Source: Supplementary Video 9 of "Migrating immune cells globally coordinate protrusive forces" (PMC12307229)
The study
The authors film mouse dendritic cells, grown from immortalized blood progenitors and matured with LPS, as they crawl through confined spaces (agarose, collagen, microchannels) towards the chemokine CCL19. They ask how the cells organise actin and respond to compression.

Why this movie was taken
It follows WASp, an activator of Arp2/3-driven actin assembly that acts downstream of Cdc42. Cells express eGFP-WASp and are squeezed between a coverslip and agarose. Imaging is TIRF, which mainly shows signal close to the coverslip; grey levels are inverted, so darker means more eGFP-WASp. The first part shows a cell with DOCK8 (an exchange factor that activates Cdc42); the second shows Dock8−/− cells. The last frame has two side-by-side panels, the left one blank; what the left panel held is unsure. Arrows were added by the authors: cyan points to the cell periphery, red to a region in the cell body. Methods give one image per second; a clock in seconds is printed and may restart between parts. Scale bar 10 µm where labelled.

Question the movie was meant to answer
Where in a confined, migrating dendritic cell is WASp found, and is its distribution the same or different without DOCK8?

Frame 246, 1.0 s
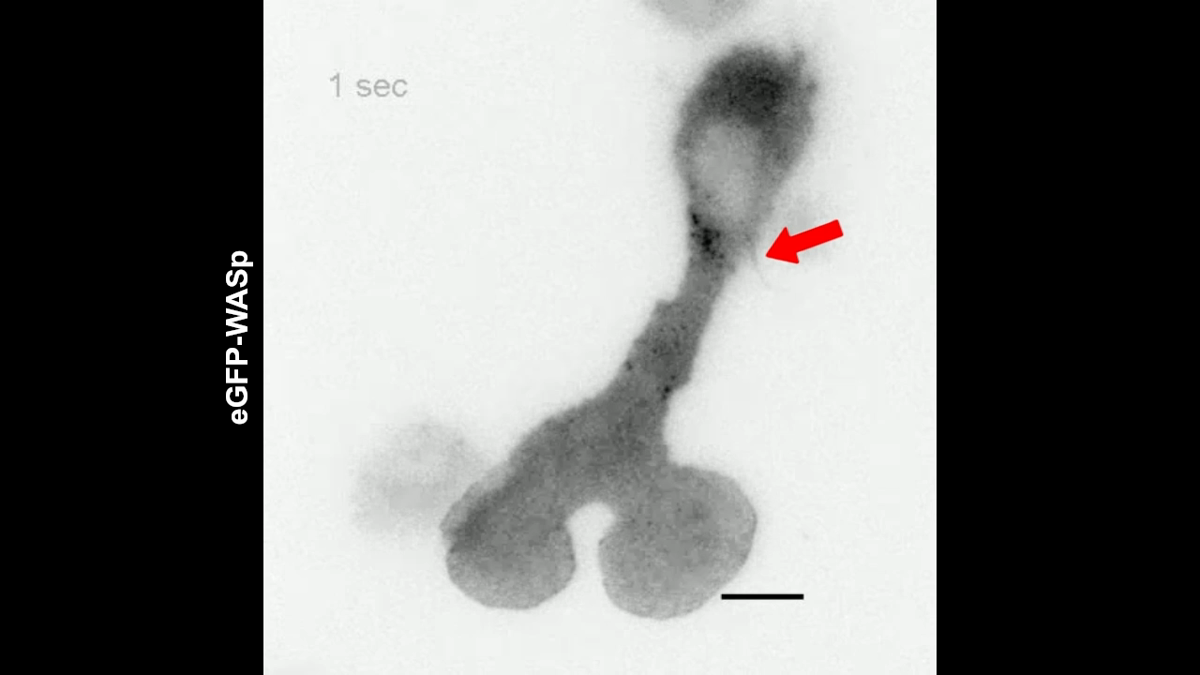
This dendritic cell, which still has DOCK8, is squeezed under agarose and has spread into a body, a narrow neck and two broad, rounded lobes with a gap between them. The lobes are probably competing leading protrusions, with the body as the rear, though one frame cannot show direction. In leukocytes generally, exchange factors such as DOCK8 load Cdc42 with GTP. Active Cdc42 then helps release WASp from autoinhibition, so that it switches on Arp2/3 and branched actin grows where WASp sits on membrane. At the leading edge this actin drives protrusion; deeper in the cell it could push back against compression. The experiment asks where WASp gathers and whether that placement needs DOCK8.

At this moment eGFP-WASp is spread through the cytoplasm, with small dense puncta clustered where the neck meets the body, near the red arrow, and a few more along the neck. These puncta lie just ahead of a pale oval that is probably the nucleus, which excludes the protein. The lobes carry a more even signal with at most a faint rim. The dense signal at the far end of the body may be thicker cytoplasm rather than recruited WASp. The puncta show local accumulation, but not whether that WASp is active or building actin.

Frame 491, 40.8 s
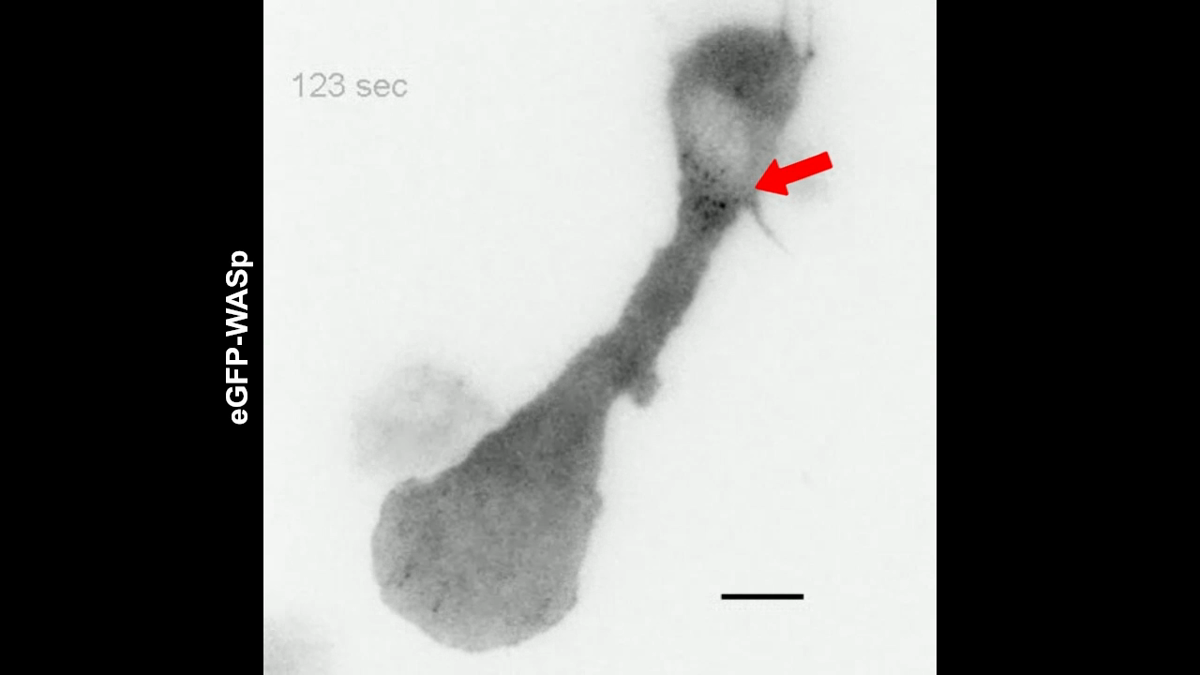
The cell resolves its two competing fronts into one. By the printed clock, the lobes briefly touch at about 23 s; from about 43 s one shrinks to a stub on the neck while the other broadens and extends, which supports the earlier reading of rival protrusions. In migrating leukocytes, the winning front generally keeps its actin assembly going while myosin contraction helps pull in the loser; cytoplasm pushed out of the losing lobe may also help fill the winner. The body follows slowly: measured against the stationary neighbour, its back edge comes in by roughly 5 µm while the surviving lobe reaches out by about 10 µm, so the cell lengthens and its neck thins. An apparent backward jump of the whole cell at about 83-101 s is a shift of the field, because the neighbour jumps with it.

The eGFP-WASp puncta stay clustered just ahead of the presumed nucleus throughout and move with it, suggesting a maintained central pool rather than a passing accumulation. The surviving lobe gains only scattered small puncta and short streaks, without a strong rim. WASp could support central actin that resists compression, but actin and force are not shown here.

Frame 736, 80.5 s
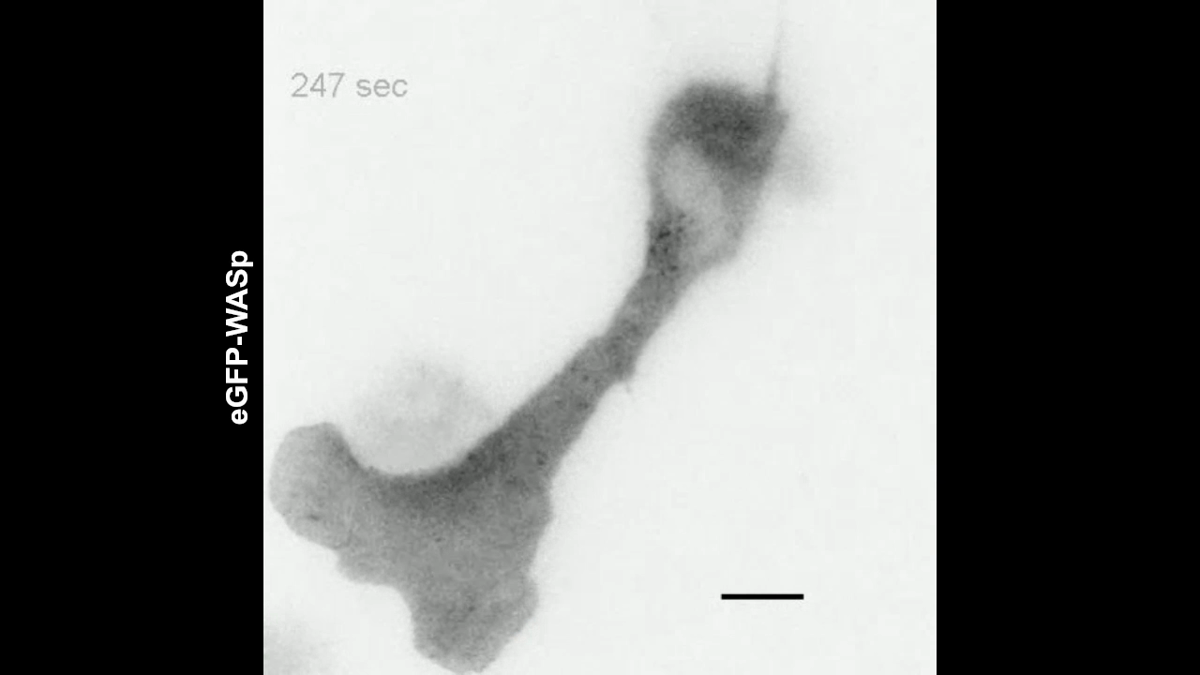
The cell splits its single front again while the body keeps following. By the printed clock, a notch is forming in the broad front at 165 s, and by 185 s two lobes are distinct. One then extends sideways, curving around a faint neighbouring object that may be another cell, so the earlier resolution to one front was only temporary. The old losing stub has nearly merged into the neck. The back edge advances by a further 7 µm or so and trails a thin fibre, probably still adhering; rear contraction by myosin may drive this, but is not shown.

eGFP-WASp shows two patterns in the same cell. Small puncta and streaks come and go in the lobes, including near the cyan arrow, fitting brief recruitment where Arp2/3 could support protrusion. The cluster ahead of the presumed nucleus pales around 140-165 s and regains distinct puncta by about 190 s, all the while advancing with the nucleus. A site that empties and refills in place points to a central pool tied to the cell body rather than to the substrate, with WASp turning over inside it.

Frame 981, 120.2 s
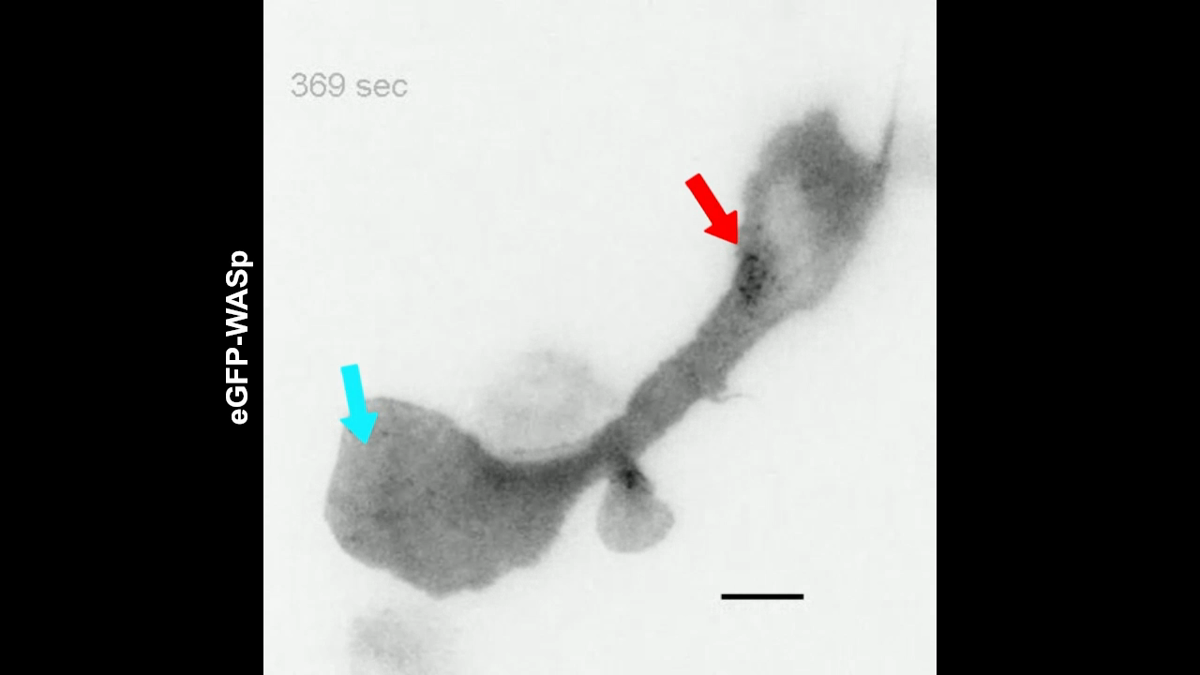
The cell settles on one front again: between about 267 and 307 s on the printed clock, the lower lobe collapses to a thin remnant while the sideways lobe broadens and extends around its neighbour. Against the faint neighbouring objects, which show that the field has been re-centred, front and body both advance by several micrometres, so the rear now keeps pace. Losing does not end protrusion: from about 327 s the remnant swells into a small rounded lobe, perhaps through renewed actin assembly or pressure-driven blebbing.

eGFP-WASp puncta become prominent in the winning lobe from about 287 s, many close to its advancing edge, then are sparse and faint by 369 s. This supports brief peripheral recruitment during protrusion. A dense patch now also sits at the new side lobe's base. The cluster ahead of the presumed nucleus rearranges, briefly looking ring-like, yet moves forward with the body, so the central pool is persistent but internally dynamic.

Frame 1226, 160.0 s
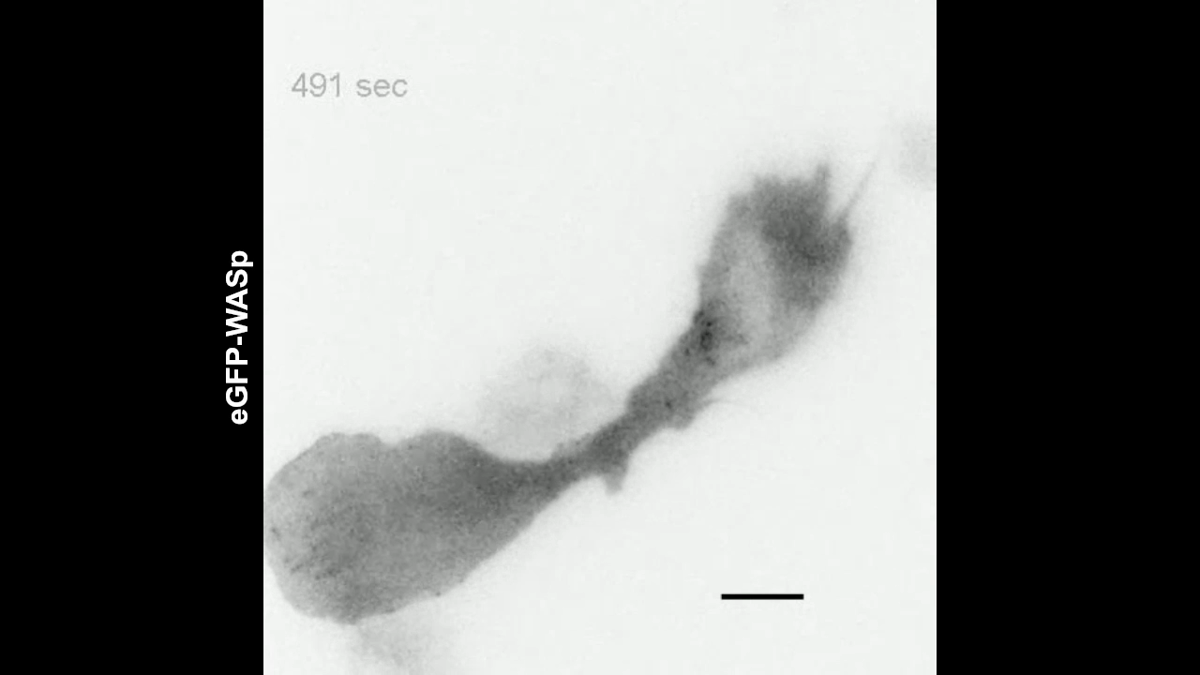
The cell now commits to one front and moves as a unit. Its leading lobe and body each advance roughly 7-9 µm past a stationary neighbour in about two minutes, while the side lobe withdraws steadily to a stub by 491 s. The rear sheds its hold: the trailing fibre thins and shortens, and the back edge pulls in, leaving short spikes that are probably retraction fibres. Myosin contraction and weakening adhesion are likely causes, but neither is imaged.

The eGFP-WASp patch at the side lobe's base becomes a compact group of puncta at the neck junction at 389 s, then largely disperses by 431 s as the lobe shrinks. WASp enrichment there therefore did not sustain that protrusion. A row of puncta also lines the concave margin wrapped around the neighbour at about 385-430 s, perhaps recruited by membrane curvature or contact. In the winning lobe, puncta return from about 411 s in shifting groups just behind the advancing edge, again fitting brief recruitment during protrusion. The cluster ahead of the presumed nucleus is dense near 400 s, then loosens from about 450 s while still travelling with the body, so the cell-body-linked pool keeps its place but not its amount.

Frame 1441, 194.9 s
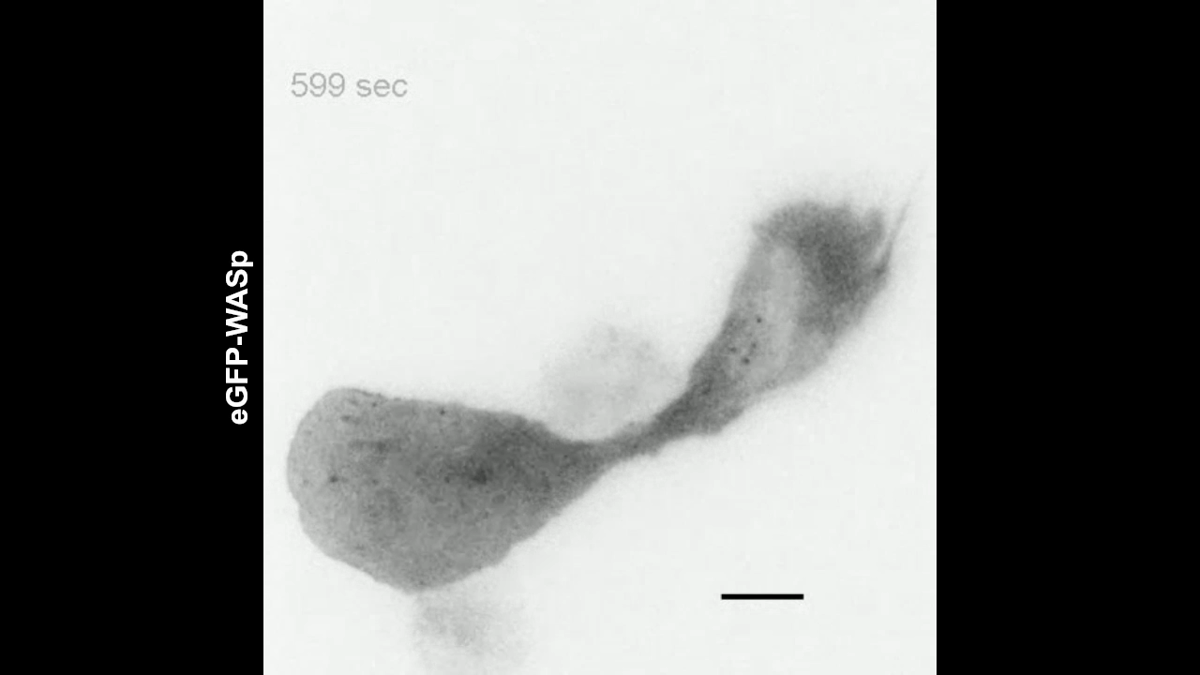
The cell keeps its single front and clears the last remnant of the losing one: the stub on the neck shrinks steadily and is absorbed by 599 s, leaving a smooth, thin neck. Front and body each move roughly 4-6 µm past the stationary neighbours, so the cell advances at nearly constant length. The front narrows to a blunt shape around 545 s, then broadens again without splitting. The rear still trails a fibre, so detachment is incomplete.

The central eGFP-WASp pool changes more than the cell's shape. Its loosened cluster spreads into scattered puncta over the neck-facing side of the presumed nucleus at about 509 s, becomes hard to see around 520-540 s, and shows only a handful of puncta by 599 s, some overlapping the pale oval. The punctate area near the nucleus averages about 1 µm², against roughly 9 µm² at its height near 400 s, although the cell's overall signal has hardly fallen. A slight focus change may blur the puncta at 520-530 s, but the pool stays sparse once the outline is sharp again. Local compression or coverslip contact may have dropped. Streaks near the leading edge at 509 s fade by 545 s; by 599 s puncta also appear deeper in the lobe, so WASp accumulation there is not confined to the edge.

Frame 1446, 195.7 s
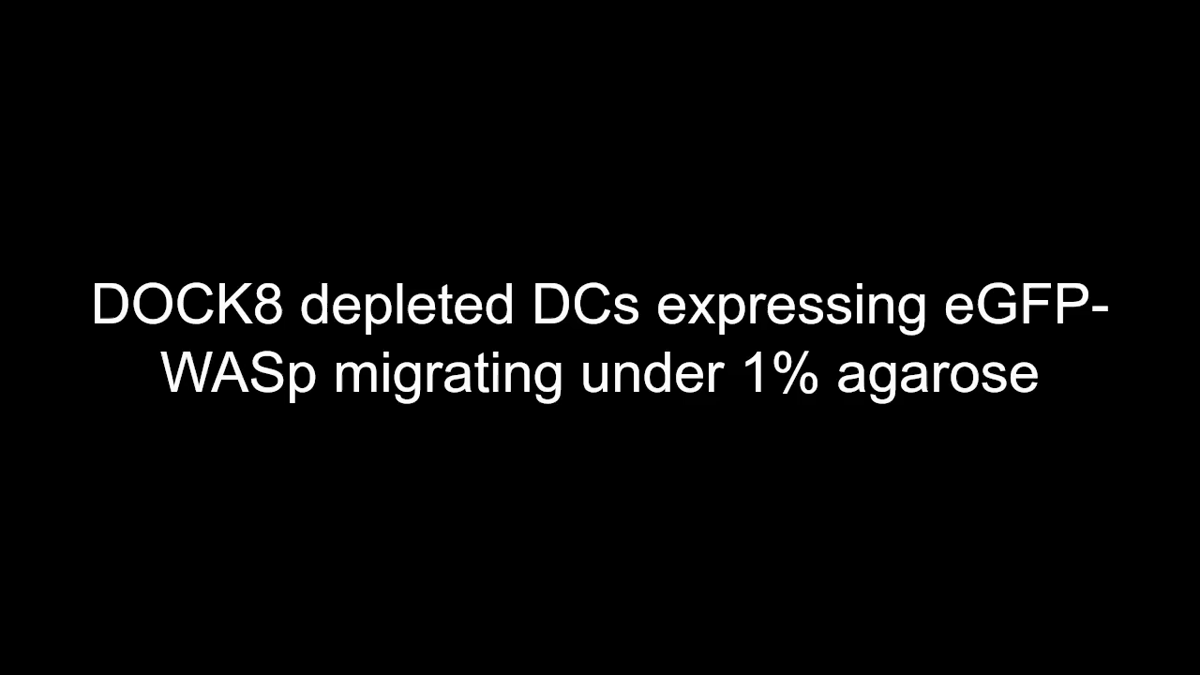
No cell is visible here: the title card ends the DOCK8-containing part and introduces different dendritic cells, which lack DOCK8 but express the same eGFP-WASp under 1% agarose. Nothing that follows continues the first cell's behaviour.

That first cell sets the reference: brief puncta and streaks in the protruding lobe, and a longer-lived but varying pool near the presumed nucleus. If DOCK8 places WASp in the central pool, that pool should be weak or missing in the next cells, while the front could keep its puncta through other inputs. DOCK8 could do this by supplying active Cdc42 or by acting as a scaffold bound to WASp and its partner WIP, and other work has not settled which matters more [PMC13314484]. If both sites depend on DOCK8, both should fade; if neither does, the pattern should look unchanged. Because the central pool had already thinned to a few puncta for the last two minutes in the cell with DOCK8, a short stretch without a cluster would not be enough to show a defect.

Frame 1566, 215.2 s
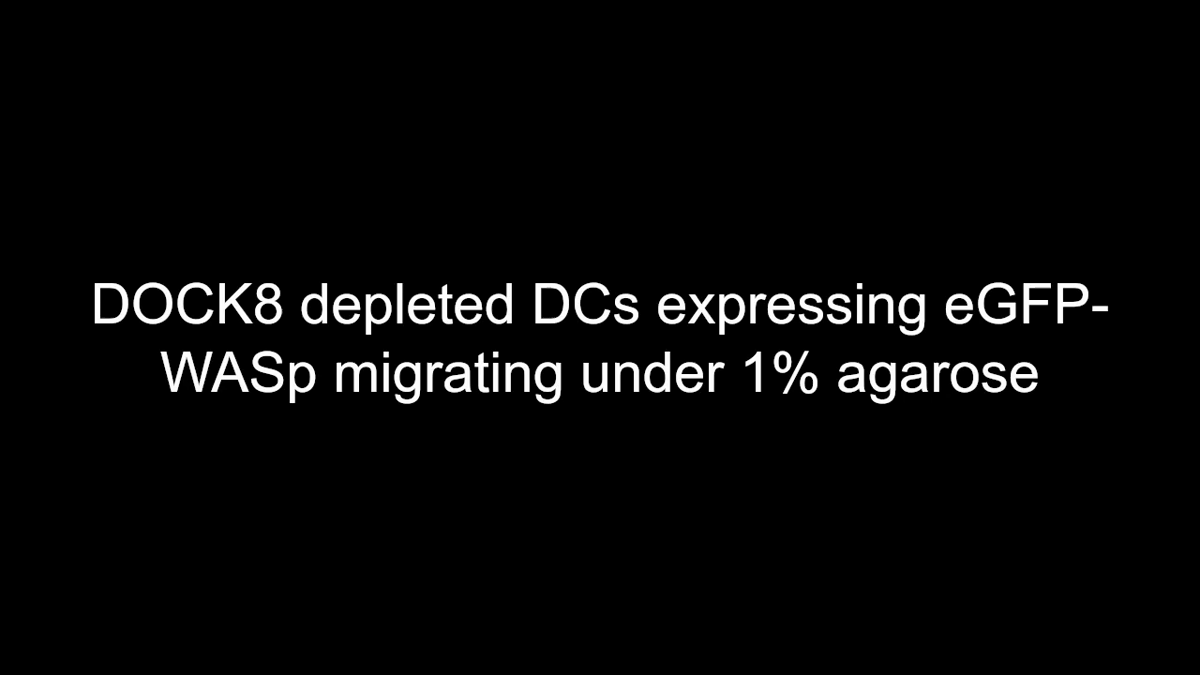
No cell is shown over this interval: the same title card is still up, so the movie gives no evidence yet about WASp in dendritic cells without DOCK8. The gap is a pause in the presentation, not a period of inactivity in a cell, and the predictions made at the start of this card remain untested.

One caution applies to the coming comparison. WASp puncta near the coverslip report where the protein gathers, but losing DOCK8 could change them indirectly, for example if the cells spread differently or press less closely against the glass. A weaker central pool would therefore be most convincing if the cell body is still in close contact with the coverslip and WASp is still plainly expressed, with puncta still forming at the front.

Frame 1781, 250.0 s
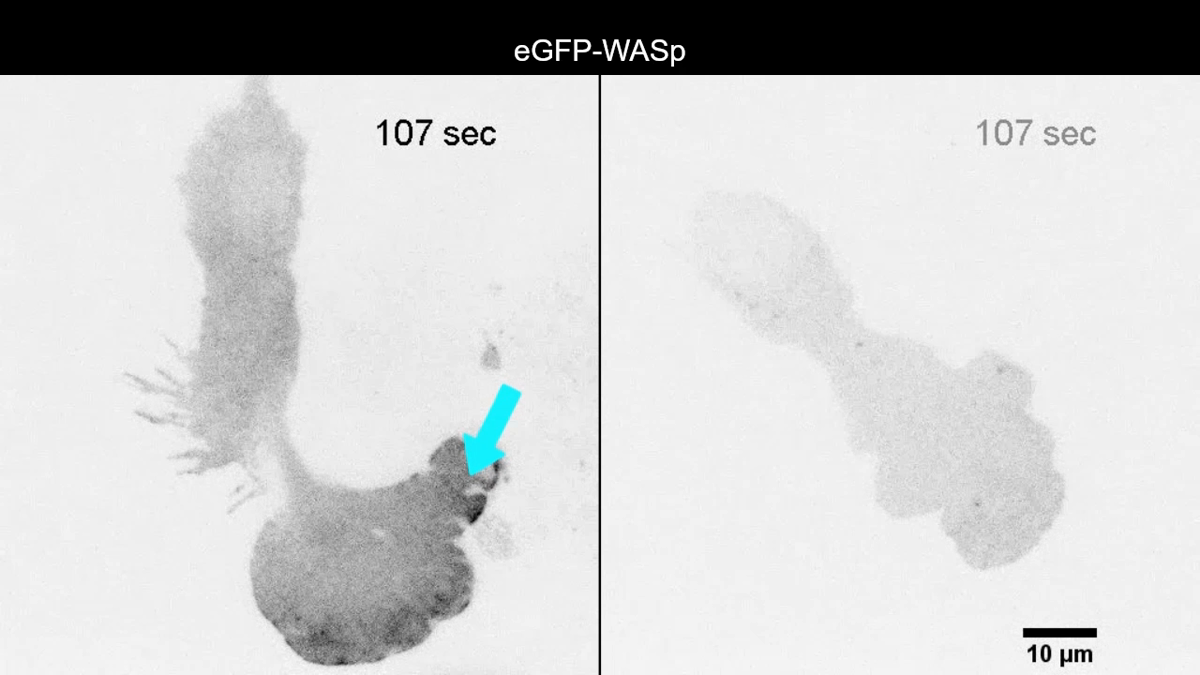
In these cells without DOCK8, WASp still gathers at the protruding front, but no central pool is seen. In the brighter cell, eGFP-WASp is already concentrated in the leading lobe at the first image and forms a dense rim by 53 s. As the lobe pushes roughly 10-15 µm sideways and its edge becomes notched, dense patches shift along the margin: a small knob carries a sharp rim at about 93-97 s, then the lobules near the cyan arrow become dense by 107 s. Other Cdc42 activators or Cdc42-independent inputs probably recruit it there.

The body around the presumed nucleus barely moves. Single puncta appear just ahead of the nucleus, as at about 17-33 s and 57-71 s, but never a group. The diffuse signal at that spot is still about 60-75% of the lobe's, so lost coverslip contact or poor expression is unlikely to be the whole explanation, though the body may be pressed less closely than the lobe. This fits the prediction that DOCK8 feeds the central pool selectively, though under two minutes is short. Meanwhile the flank retracts, leaving spiky probable retraction fibres, and the neck narrows and pales, perhaps lifting from the glass.

The second cell advances front and rear by about 8-10 µm with scattered puncta and no cluster, so migration continues, but its dim signal makes it weaker evidence.

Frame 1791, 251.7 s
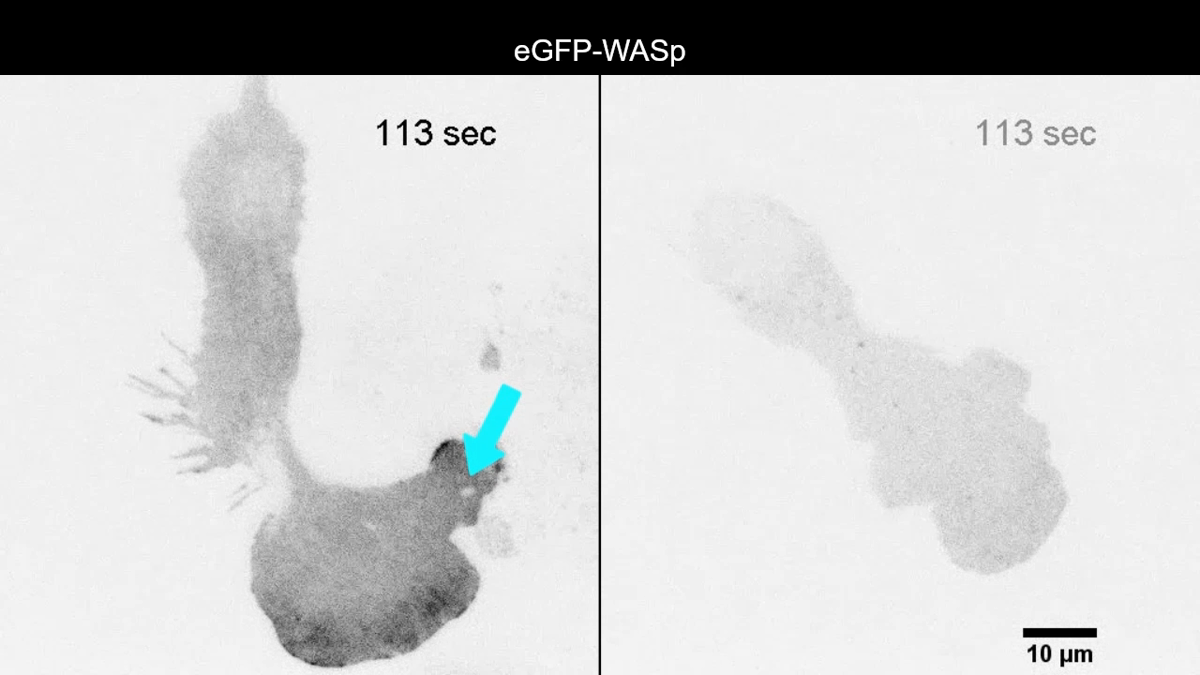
The DOCK8-deficient cell relocates WASp along its protruding margin within seconds. By the printed clock, the small lobule beside the faint neighbouring object has a dense eGFP-WASp edge at 107-109 s that is mostly lost by 111-113 s. Meanwhile the adjacent knob, whose earlier rim had faded by about 99 s, regains a sharp dense rim by 113 s. The cleft between these lobules narrows to a small enclosed pale spot, suggesting that they are closing around an uncovered patch or obstacle. The main lobe's notched flank smooths and bulges slightly outward, with WASp still enriched behind its edge.

Such rapid local loss and gain, including return to a site used before, suggests that WASp binds membrane briefly and is recruited again, probably by short-lived activating signals that do not require DOCK8. Whether actin follows is not shown.

The body stays in place and still forms no central cluster, but six seconds adds little to that comparison. The second cell barely changes, with only isolated puncta.

